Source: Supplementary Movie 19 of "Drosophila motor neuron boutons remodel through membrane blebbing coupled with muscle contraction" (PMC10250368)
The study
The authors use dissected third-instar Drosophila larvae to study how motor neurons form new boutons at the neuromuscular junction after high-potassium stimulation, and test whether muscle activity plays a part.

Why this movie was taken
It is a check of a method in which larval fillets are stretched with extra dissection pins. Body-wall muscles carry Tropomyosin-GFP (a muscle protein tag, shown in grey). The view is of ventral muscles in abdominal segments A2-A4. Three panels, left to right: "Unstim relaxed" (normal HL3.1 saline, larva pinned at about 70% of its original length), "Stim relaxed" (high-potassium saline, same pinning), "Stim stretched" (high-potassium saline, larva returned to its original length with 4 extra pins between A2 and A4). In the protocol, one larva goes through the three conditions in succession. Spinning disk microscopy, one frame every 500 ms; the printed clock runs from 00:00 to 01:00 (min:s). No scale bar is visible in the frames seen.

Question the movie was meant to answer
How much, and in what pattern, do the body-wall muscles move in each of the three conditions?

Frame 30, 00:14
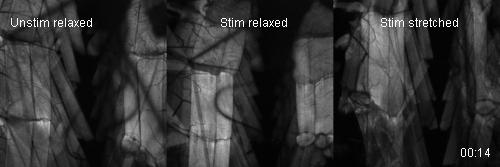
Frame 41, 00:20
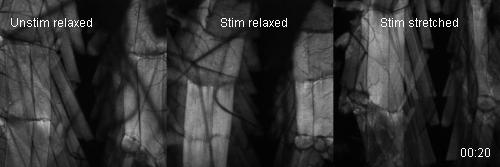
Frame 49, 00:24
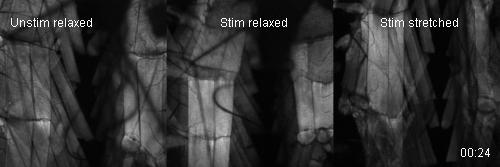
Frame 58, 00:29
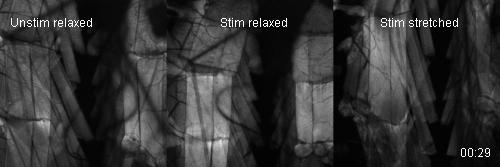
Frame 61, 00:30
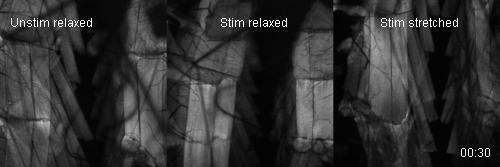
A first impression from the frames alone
Bright Tropomyosin-GFP nodes return at nearly the same places in every other bout. Seen: at 00:11, 00:32 and 00:52 blotches appear partway along the broad fibre and about mid-length in the slim fibre, with one near the far end of the broad fibre clearest at 00:11 and 00:52. They come only when the neighbouring segment is short and this one has been towed, then spread or fade over about two seconds. The near-repeat of positions goes beyond the recurrence already noted and makes a fixed feature of the cell likely. Inference: sarcomeres near a local calcium source, perhaps synaptic sites or a stiff region, shorten while others in series yield, so a cell of unchanged length contains contracted and stretched zones. A repeatable buckle rising into focus would look similar. In a study of bouton addition, local contraction near synapses would matter because whole-fibre length would miss it.

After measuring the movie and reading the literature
Two muscle fibres brighten first in patches
In one potassium-stimulated fly larva, two neighbouring muscle fibres brightened first in small patches in three of five movement bouts, at similar but not identical places, and the movie cannot tell whether those patches are local contraction or tissue tilting into focus.

The decisive tests could not be run. Sarcomeres are unresolved, there is no depth information, and no synapse or calcium marker. Two tests that could be run, edge bulge and axial strain, gave no support for local contraction.

What is seen is narrower than the first report. In one larva, two adjacent stimulated fibres brighten in patches in bouts 1, 3 and 5 of five, and not in 2 or 4. The slim patch rises from about 105 to 150-160 grey levels in all three. The third broad patch is weak, and the distal broad patch is clear only once.

Do patches return to the same place? In the broad fibre they lie at 0.33-0.39 of its length (p=0.024 against random placement, three events), though the third is shifted sideways. In the slim fibre the answer depends on the frame chosen: 0.62-0.65 at selected frames, but 0.65-0.78 at peak strength, and one distal spot came first. Far-side fibres do not show a clean alternating rule either.

The reader's condition, a short neighbour, also holds in the bouts without patches. A better correlate is the fibre's own state: the broad fibre averages 63 px in patch bouts and 54 px otherwise, and it must also be dim, since long bright periods lack patches.

Uneven onset of contraction is my leading reading, at about 50%. While the slim patch brightens, the proximal part of that fibre dims by a further 6-11% in all three bouts. Most of its dimming came earlier, a trachea moves nearby, patch-free bouts were not compared, and the broad fibre's middle dims in only one bout. More seriously, brightness does not track fibre length (r=-0.11) but does track tissue position (r=-0.72), so a ridge or tilt entering focus remains at about 35%. Fixed stimulated muscle in Supplementary Fig. 25b has dense, tightly striated bands, but so does stretched muscle, and the paired alpha-actinin signal is dimmer there.

The paper measures whole length of muscle 6 and does not mention patches. The nearest paper opened, PMC12143780, shows early end-plate contraction stretching the rest of a frog fibre. What would be new is recurring patches in larval muscle; cause and synaptic link are untested. Depth stacks with sarcomere and synapse labels would settle it.

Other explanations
1. Tilt, ridge or buckle moving tissue into focus, about 35%. For: brightness follows tissue position rather than length; no bulge; anterior and lateral tissue brighten and dim together; no resolved striations. Against: fibres are long, not slack; panel-wide sharpness unchanged; patches at different levels in adjacent fibres. Not excluded.
2. Late relaxation of an earlier contraction, about 5% on the near side: near fibres are fairly uniform and dim at frames 21 and 62-63 before patches. More plausible for far-side bands.
3. Moving tracheal shadows shaping the patch and the apparent dimming, about 7%: they split the broad patch and cross near the proximal slim box, but can hardly create a 45-55% rise.
4. Compression, saturation or splicing, under 3%: smooth over 4-6 frames, unsaturated.
Within the leading reading, preferred places could reflect synapses, stiff or damaged regions, attachments or tracheal tethering; none is tested.

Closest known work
PMC12143780 (opened by passages), nearest: frog sartorius, early local contraction at the end-plate stretches the rest of the fibre, then contraction spreads. Same: local onset with lengthening elsewhere in a fibre. Differs: milliseconds, action potential, mapped end-plate, displacement measured by particles.
PMC6189036 (opened by passages): mouse tibialis anterior, sarcomere-length dispersion rises on activation. Same: non-uniform contraction in series. Differs: sarcomere scale, no recurring patches.
PMC7573238 (opened by passages): larval body-wall muscle calcium and coupling; no nodes in the passages read.
PMC4965782, PMC4829418 (listing only): segmental waves.
PMC10250368 (source, opened): whole length only.
Left as new, if real: recurring visible patches in larval body-wall fibres under high potassium, one larva. Ten searches found no report; local contraction in arthropod muscle is classical from memory, unverified.

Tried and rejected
Optical-flow strain: inconsistent. Edge bulge: none on broad; slim unusable. Local sharpness: inconsistent. Slim lower border jumped in frames 63-67 and 99-104 and was replaced by values read from images. Broad lower border also deviates in places (frames 22-24: 145, 145, 141 px against flow 150.7, 150.3, 147.1).
Withdrawn from my first draft: proximal dimming of 13-20% as reciprocal (only 6-11% coincides with the node's rise, and not generally in the broad fibre); distal patch in all three bouts (clear in one); fixed slim site at p=0.013 (depends on the frame chosen); far-side slim recurrence listed as four events (seven peaks found).

